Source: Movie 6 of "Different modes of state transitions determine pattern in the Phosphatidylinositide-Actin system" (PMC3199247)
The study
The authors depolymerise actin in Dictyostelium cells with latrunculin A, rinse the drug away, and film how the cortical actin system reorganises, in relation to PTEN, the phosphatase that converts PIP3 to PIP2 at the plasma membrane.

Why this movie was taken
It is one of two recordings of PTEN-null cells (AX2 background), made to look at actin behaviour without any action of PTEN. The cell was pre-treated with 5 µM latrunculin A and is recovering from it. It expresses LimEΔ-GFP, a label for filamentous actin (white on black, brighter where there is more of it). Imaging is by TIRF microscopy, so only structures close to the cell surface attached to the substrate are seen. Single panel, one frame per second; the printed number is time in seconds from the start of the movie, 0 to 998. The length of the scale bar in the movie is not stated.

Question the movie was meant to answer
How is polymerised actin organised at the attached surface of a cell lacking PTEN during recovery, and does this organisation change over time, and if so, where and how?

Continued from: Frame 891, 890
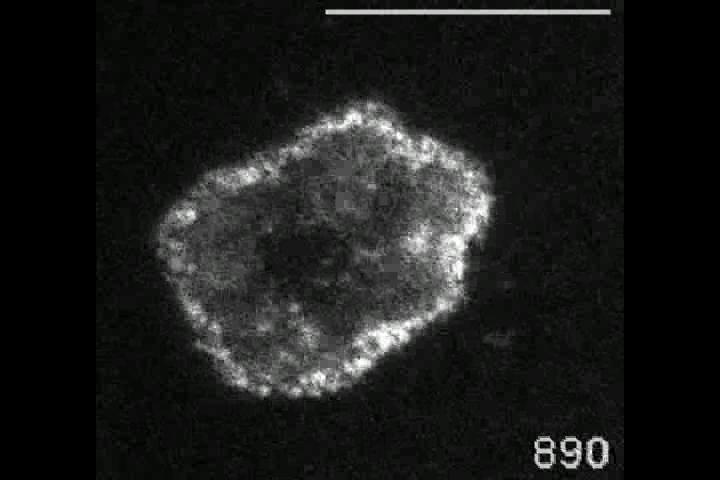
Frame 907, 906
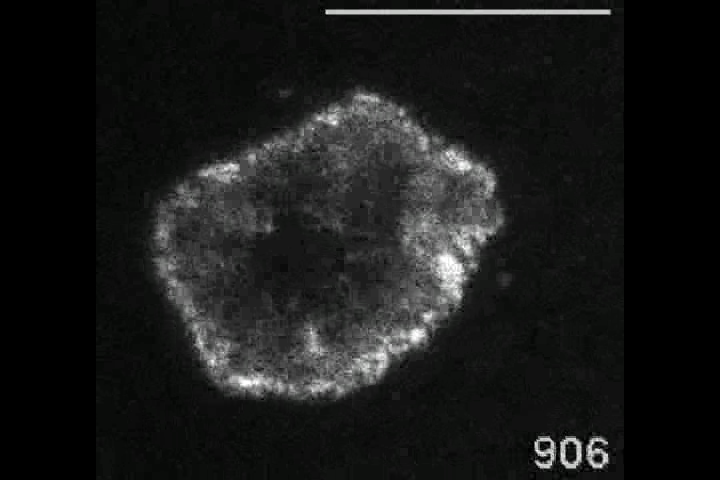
The cell is thinning its wave rim along the upper side while still pushing it outward, so net filament loss behind the front is now outpacing its advance: total LimEΔ-GFP in the domain falls by about a tenth although the domain grows. The top and upper-right corner move slightly outward as the rim there loses a third or more of its peak signal, leaving a narrower, patchier band; the left rim changes little. Dimming with continued advance suggests weaker assembly per length of front; partial lifting from the substrate could contribute.

The depleted centre enlarges about twofold and, from about 898 s, extends toward the upper right. There it meets a broad zone of denser actin with a fairly sharp inner edge, which still lags the rest of the domain in clearing. In this zone the indented right margin edges outward, but its neighbour above keeps pace, so the notch remains. Just inside, actin condenses into one bright mass by 906 s, supporting local reassembly there.

Two small foci beside the depleted centre last from about 892 to 898 s and then fade, again like brief endocytic bursts, though this is unproven.

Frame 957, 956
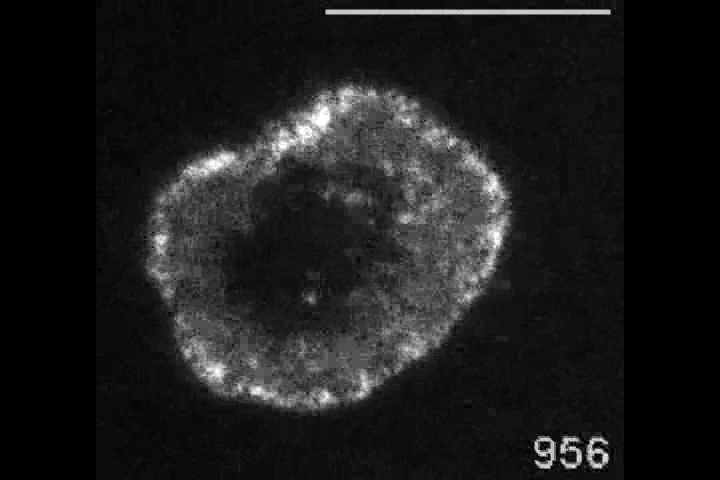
The cell has brought its actin wave close to a steady ring: a beaded rim, a belt of intermediate filament density and a sharply depleted centre. The border rounds up and gains ground at about half its earlier pace. The right-flank indentation fills by 924 s as the bright mass inside it disperses, so assembly there has shifted to the edge. No patches or cytosolic haze are seen beyond the rim, so it now probably lies at the edge of the attached area and advances only as the cell spreads.

Assembly along the rim still fluctuates. LimEΔ-GFP peaks on the lower left around 932 s and then breaks into foci, while the upper left strengthens from 940 s and bulges on both sides of a renewed notch. The thinning I described at 906 s was therefore not a lasting decline of the front.

The centre more than doubles in area and sharpens as filaments are lost, yet small foci keep appearing and fading within it. Its signal falls close to the level outside the cell, below the haze of the patch stage, so slight lifting of the membrane or capture of free reporter by the wave may add to the loss. Brief endocytic bursts are possible. Centre and belt thus remain distinct without PTEN, perhaps through delayed inhibition behind the front.

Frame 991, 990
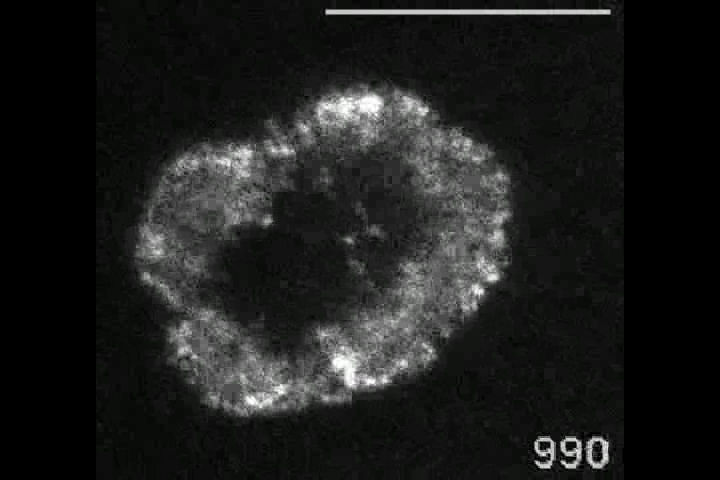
The cell's actin ring does not stay steady, as I suggested at 956 s: its border breaks into lobes and its belt regains filaments, while the centre stays depleted. The bright upper-left bands fade by 968 to 972 s, and a notch forms on the lower left from about 972 s. The left tip and lower-left border edge outward, but the lower margin between lobes withdraws slightly, so neighbouring stretches again progress independently.

The thin rim gives way in places to a broader, denser belt, and total LimEΔ-GFP rises by about a tenth. Inside the lower margin, scattered foci from 968 s grow into a bright mass that reaches the indented edge by 984 to 990 s. Renewed Arp2/3-driven assembly behind a stalled front is likely, though local retraction could also compact the cortex. The top brightens late.

The depleted centre extends toward the upper and lower borders in places but gains little area overall, so clearing is now nearly balanced by assembly around it. Within it, a pair of foci is bright from about 976 to 980 s and largely dispersed by 990 s, so brief local nucleation persists there.

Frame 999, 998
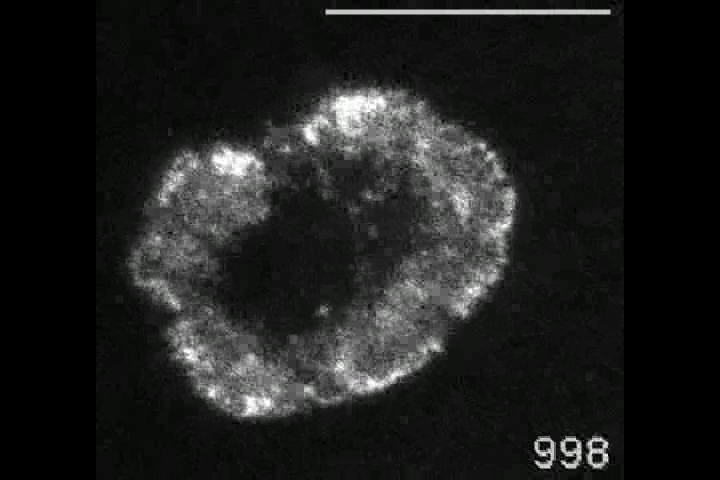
The cell ends the recording with its actin wave still active but split into lobes, each building filaments on its own schedule. LimEΔ-GFP concentrates into a bright mass on the upper-left lobe from about 992 s, and the top stays strong. Between them the notch weakens, through failed assembly or membrane lifting. The bright mass behind the lower margin disperses by 998 s as a thin rim sharpens at the edge, so assembly probably shifted back to the front. The left and right flanks edge outward while a new notch forms on the lower right. A denser streak appears inside the right flank from 996 s, another sign of reassembly behind the front.

The centre stays depleted; its earlier foci fade and a new one appears near its lower border.

Over the movie, without PTEN, scattered patches gave way to an expanding wave that separates a dense outer belt from an actin-poor interior, and the cell spread with it to about three times the area it occupied at the patch stage. PTEN is therefore not essential for this patterning, although how PIP3 is distributed remains untested here.

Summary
Actin in the attached cortex behaves as a self-organising network, in which local assembly competes with continual disassembly. From 0 to about 600 s, this PTEN-null cell recovering from latrunculin A built actin only in separate patches. Many sites persisted for minutes while their actin content fluctuated within seconds. From 604 to 636 s a small front travelled to the upper-left edge and collapsed. Between 644 and 712 s, actin at the lower-left border grew from a ring-like patch into a dense, expanding domain, mostly on ground the cell had not occupied before. By 792 s, LimEΔ-GFP showed a dense front around an interior of intermediate filament density, with growth outside and loss inside: a propagating wave. Outlying patches were incorporated or disappeared. The front advanced unevenly, became two-lobed by 816 s and was almost closed by 890 s. Filaments in the centre were progressively lost from about 834 s, leaving a rim, a broad belt and a depleted centre by 956 s. At 998 s the border was again lobed and still active, and enclosed about three times the area attached at the patch stage. Arp2/3-driven branching with delayed inhibition probably underlies this, but neither was imaged.

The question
The movie answers this clearly for this one cell. Polymerised actin was first organised as scattered, dynamic patches (0 to about 600 s). The organisation then changed, briefly at the upper left (604 to 636 s) and lastingly from the lower-left border (644 to 712 s), where a continuous actin domain formed and spread outward and across the attached surface. Actin became concentrated at the domain's border (736 to 792 s), and later the centre was depleted (834 to 998 s), so rim, belt and centre differed strongly. PTEN is therefore not required for this patterning. The movie only partly addresses mechanism: it shows no PIP3 and no membrane marker, only a faint cytosolic haze as a guide to the attached area, and no PTEN-expressing control. A companion recording of a PTEN-expressing cell (Movie 4) also shows actin rings with a dimmer centre, but effects of PTEN on wave speed, shape or frequency cannot be judged from this movie.

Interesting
1. The wave does not simply cross membrane that was already attached. At 712 s about three quarters of the domain lay beyond the earlier attached area, and by 998 s about two thirds did. I am fairly sure that the cell spreads with the wave, less sure whether the wave drives the spreading or follows it. A membrane dye or interference reflection imaging would decide.

2. Patches persist for some 600 s; then several sites swell together, one makes a front that dies at the edge within about 35 s, and another takes off. This suggests an excitable threshold, reached locally and not always sustained. I am confident of the timing in this cell, less of the cause. Imaging active Ras and PIP3 alongside LimEΔ-GFP, or inhibiting PI3-kinase before onset, would test it; in other recovering cells that inhibition stops waves but leaves patches [PMC2851664].

3. The centre clears well after the front passes, yet short-lived foci appear in it and no second wave starts there by 998 s. It may be returning to the patch-bearing state of cortex outside waves: in the other PTEN-null recording (Movie 5) a similar centre clears, the ring then breaks, and the area joins cortex with scattered foci. A refractory period, or membrane lifting, could also explain it. I am fairly sure of the foci, but their endocytic nature and the state of the centre are guesses. Clathrin and PIP3 co-imaging, a membrane marker and longer recordings would test them.

